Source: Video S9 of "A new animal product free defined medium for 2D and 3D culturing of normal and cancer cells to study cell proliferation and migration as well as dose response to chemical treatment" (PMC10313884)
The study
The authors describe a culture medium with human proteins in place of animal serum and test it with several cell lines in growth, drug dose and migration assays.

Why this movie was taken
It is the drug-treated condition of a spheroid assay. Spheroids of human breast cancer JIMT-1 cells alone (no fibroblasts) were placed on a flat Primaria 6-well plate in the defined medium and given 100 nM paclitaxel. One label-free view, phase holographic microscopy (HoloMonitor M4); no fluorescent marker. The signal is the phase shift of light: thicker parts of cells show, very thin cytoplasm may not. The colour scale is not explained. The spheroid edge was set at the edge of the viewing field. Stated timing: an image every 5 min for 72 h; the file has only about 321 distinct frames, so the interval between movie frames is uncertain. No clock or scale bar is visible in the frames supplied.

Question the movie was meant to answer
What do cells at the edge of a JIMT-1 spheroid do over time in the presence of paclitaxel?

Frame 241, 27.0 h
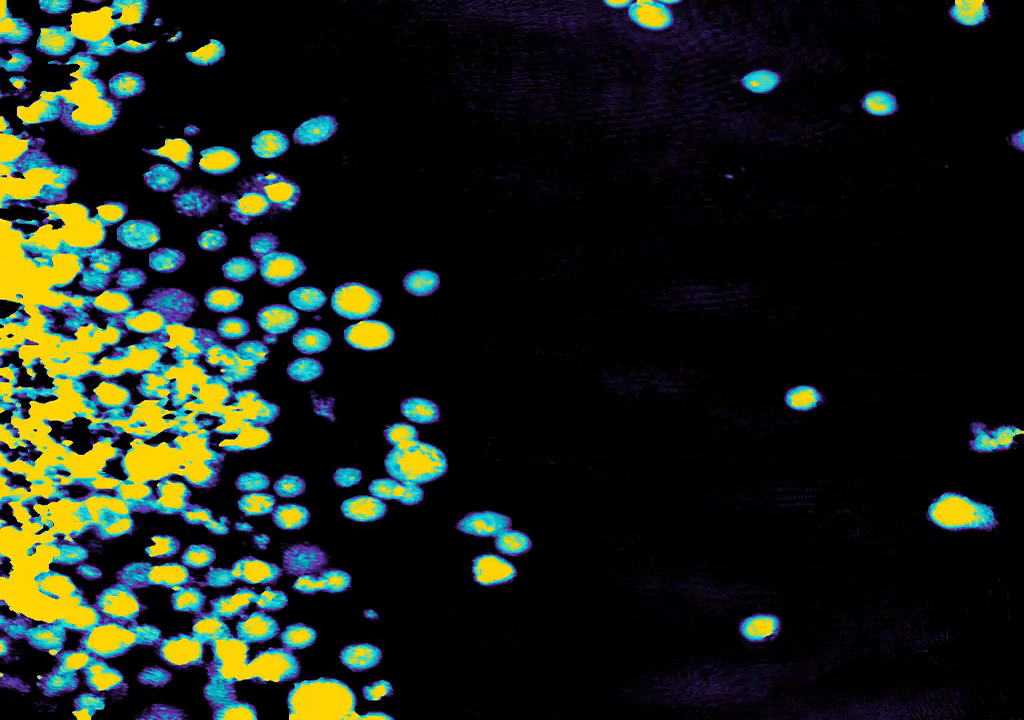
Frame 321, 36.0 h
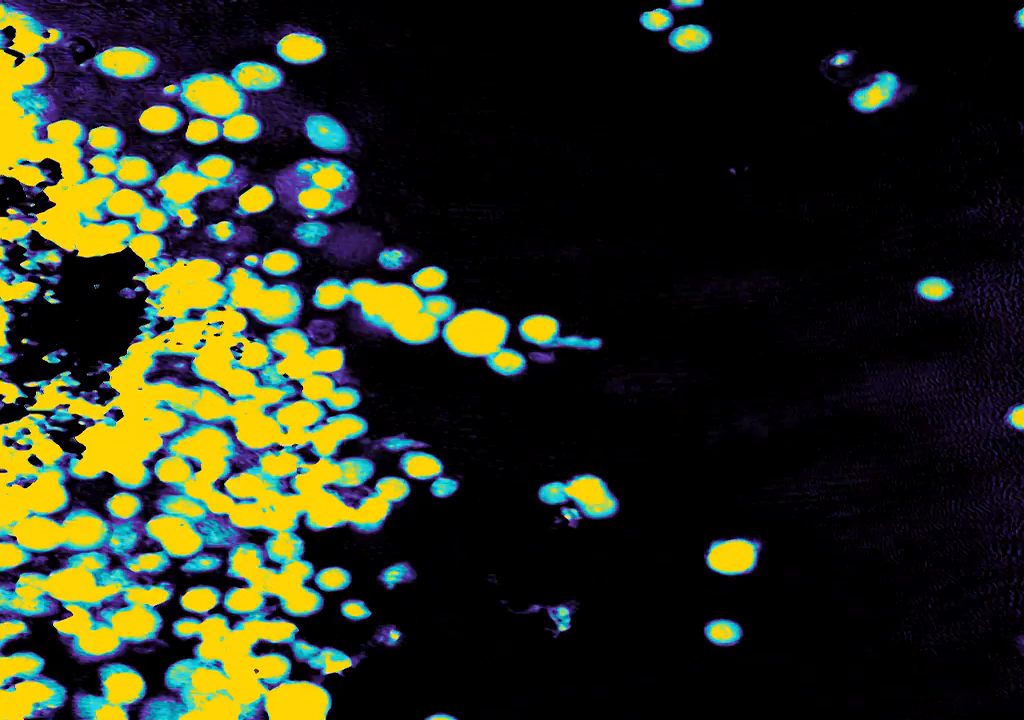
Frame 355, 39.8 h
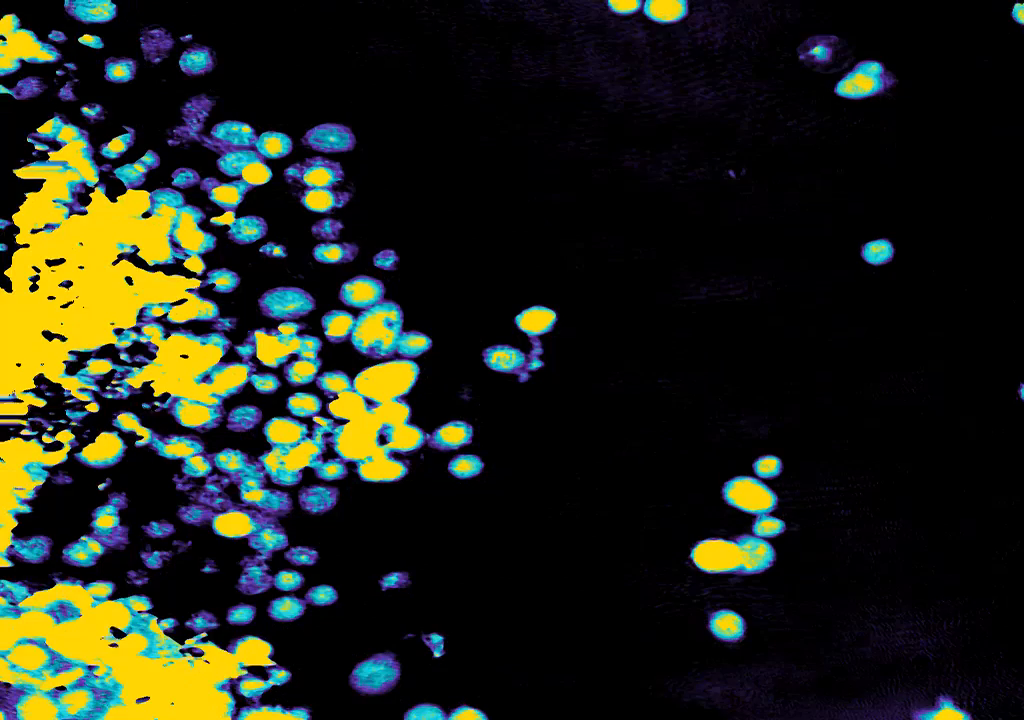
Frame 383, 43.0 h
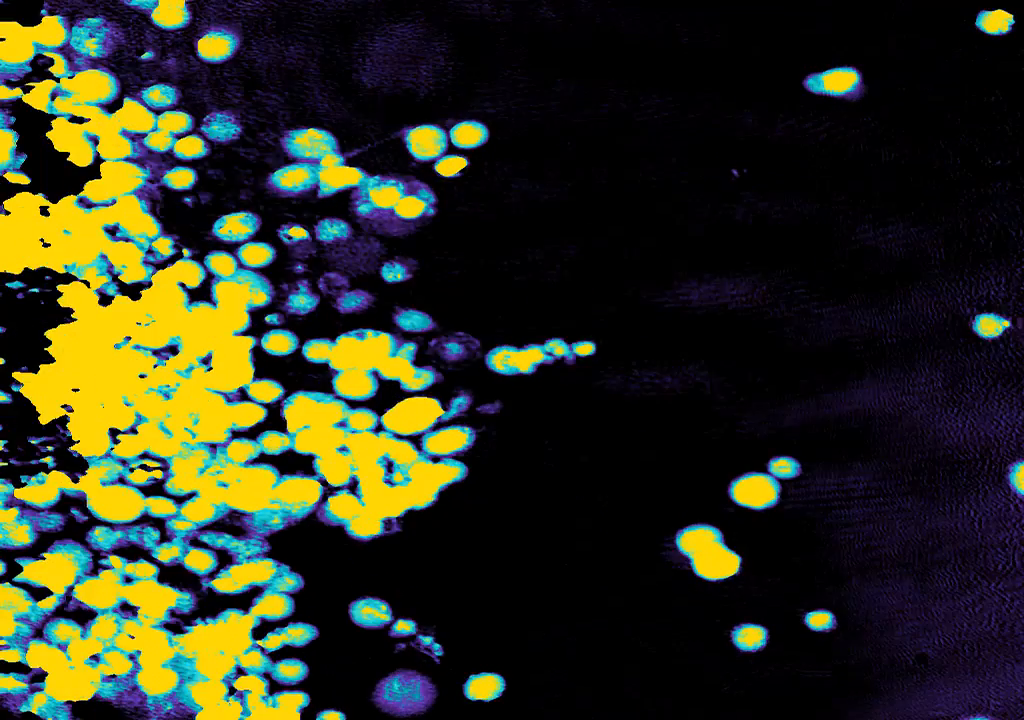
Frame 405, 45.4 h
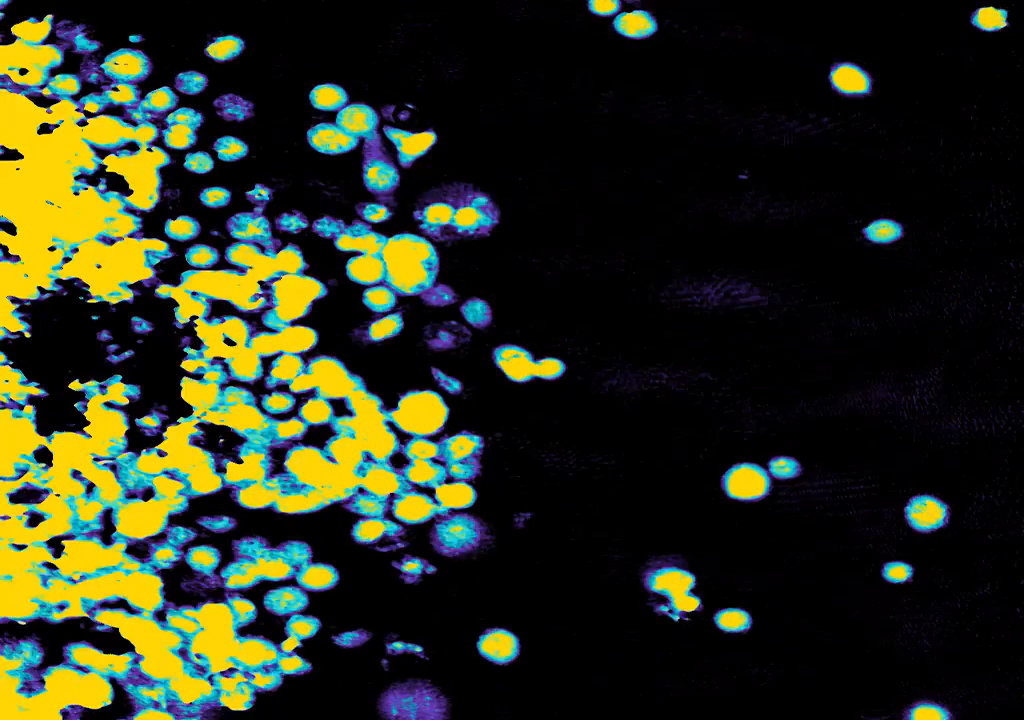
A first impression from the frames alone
One thin cell carries two equal thick bodies for about 30 h, then the bodies shrink and the cell is lost. Frames: a broad thin body holds two round thick lumps from about 26.5 h. The lumps change from stacked to side by side and back while the whole cell relocates, so they travel with it. They become small from about 49 h, the thin skirt disappears near 56.3 h and a ragged remnant remains until about 59 h. Knowledge: slippage from paclitaxel arrest usually gives several unequal micronuclei, not two equal bodies the size of small cells. Inference: two engulfed neighbours being degraded (cell-in-cell), or a binucleate cell whose nuclei condense, fit better than simple slippage. The slow shrinkage before loss of the skirt particularly suits digestion of inner cells.

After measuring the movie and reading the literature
Two dense bodies fade inside one drug-treated object
In one paclitaxel-treated breast cancer spheroid, a single pale round object carrying two equal dense bodies turned as one unit for many hours, its bodies faded one before the other, and its pale part then spread and collapsed; the movie cannot show whether the bodies were swallowed cells or the insides of one dying cell.

What cannot be decided comes first: the movie has no nuclear or membrane marker, the dense bodies exceed the colour scale, and formation was not seen. So swallowed cells cannot be told from the contents of a dying cell. The count is one object in one movie.

That object is real. At the upper rim of the spheroid a pale, granular, rounded object with two nearly equal dense bodies is followed from frame 235 to 499. It is absent at 233 and complete at 235, with blebs and small satellites, so it probably settled or drifted in. The bodies keep a mean spacing of 22-26 pixels. The skirt turns with them: it matches better in the frame of the bodies than in that of the dish in 19 of 20 turns before frame 401 and 18 of 21 after, although before 401 part of that match is symmetric glow.

From about frame 401 the bodies fade, one ahead of the other: 234 against 5 saturated pixels at frame 457, with partial reappearance of the weaker one later. The pale area then grows from about 1,200 to 1,900 pixels, and between 499 and 501 it collapses to a ragged remnant. Other cells also lose saturated area in this period, so part of the fade may be shared; one dense neighbour stayed stable after frame 461.

Digestion of two engulfed cells would explain fading one at a time. Paclitaxel promotes entosis in 16HBE and MCF7 cells and inner corpses shrink (PMC5505699); the last entosis stage may exceed 24 h (PMC5624876). Yet no engulfment, vacuole, crescent or host nucleus is resolved, and mass transfer cannot be measured. A ready-made, blebbed, loosely attached object that spreads and collapses suits a dying cell or unfinished division pair; a microtubule-drug conjugate gives apoptotic and multinucleated JIMT-1 cells (PMC3219209). Against that, the bodies stay dense for very long. I put dying cell at about 50%, cell-in-cell at about 30%. Late nuclear condensation is not supported: the bodies are dense first and fade.

Duration is uncertain: S5 and S10 have 865 frames, exactly 72 h at 5 min, S9 only 642, so the episode may be about 22 h rather than 30 h.

No convincing repeat appeared in 3 movies opened, but the detector caught the known object in only 21 of 119 frames. The paper's text, Fig. 5, Fig. 3 and supplement report movement, wound closure and viability only. What remains is one unlabelled case of a known kind of event, identity open.

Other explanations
1. Double cell-in-cell (two engulfed cells or corpses being degraded), about 30%. For: two dense bodies in one pale object fading one at a time; pale area rises; paclitaxel promotes entosis in 16HBE and MCF7 (PMC5505699); last entosis stage can exceed 24 h (PMC5624876). Against: engulfment not seen; no vacuole ring, crescent or separate host nucleus resolved; object turns freely; mass transfer untestable because index is clipped; weaker body partly reappears.
2. Two dead cells stuck to a ghost or debris, about 12%. For: arrives as a ready-made cluster. Against: constant spacing, common turning, never separate, skirt intact until 499.
3. Living binucleate cell flattening, about 8%. For: area rises with nearly flat index. Against: fade starts about 401-436, before the area rise at about 471, and is unsynchronised. Late nuclear condensation is not supported: bodies are dense first and fade.
4. Pure display artefact: unlikely. Object persists through baseline jumps (247, 437), but shared drift may explain part of the fade.

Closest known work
PMC5505699 (opened, passages), nearest: taxol raises mitotic entosis in 16HBE and MCF7; an MCF7 inner corpse shrinks over time. Same: paclitaxel, breast/epithelial cells, shrinking inner body. Differs: labelled, engulfment seen; here JIMT-1, two bodies, formation unseen, outer part also lost. Left as new, only if it is cell-in-cell: two inner bodies fading in turn in a JIMT-1 host that is then lost.
PMC5624876 (opened, passages): MCF7/A431 entosis stages about 1, 7, 3, 3 and >24 h; inner cell degraded in 9 of 13. No drug.
PMC9632905 (opened, passages): doxorubicin-treated senescent MCF-7 engulf and break down one or several neighbours.
PMC10669708 (opened, passages): label-free tomography of engulfing MCF7; empty vacuole follows and host survives. Neither is seen here.
PMC3219209 (opened, passages): the microtubule-drug conjugate T-DM1 gives apoptosis, aberrant mitoses and giant multinucleated cells in JIMT-1 xenografts; no live imaging.

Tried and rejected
Dry-mass transfer: index is saturated in the lumps, and dips in mid-fade, so it decides nothing. First rotation test had lump light in its ring; replaced by a sector-limited test, which still has some symmetric glow before frame 401. Star-shaped neighbour as control: merged with others before 461, usable only after. Single-cell population: median saturated area also falls, 127 px (401-440), 24 (441-480), 4 (481-520), with changing composition; this goes against reading the whole fade as specific. Repeat search: detector sensitivity 21 of 119, too low for a rate. True frame interval: not measurable from pixels.

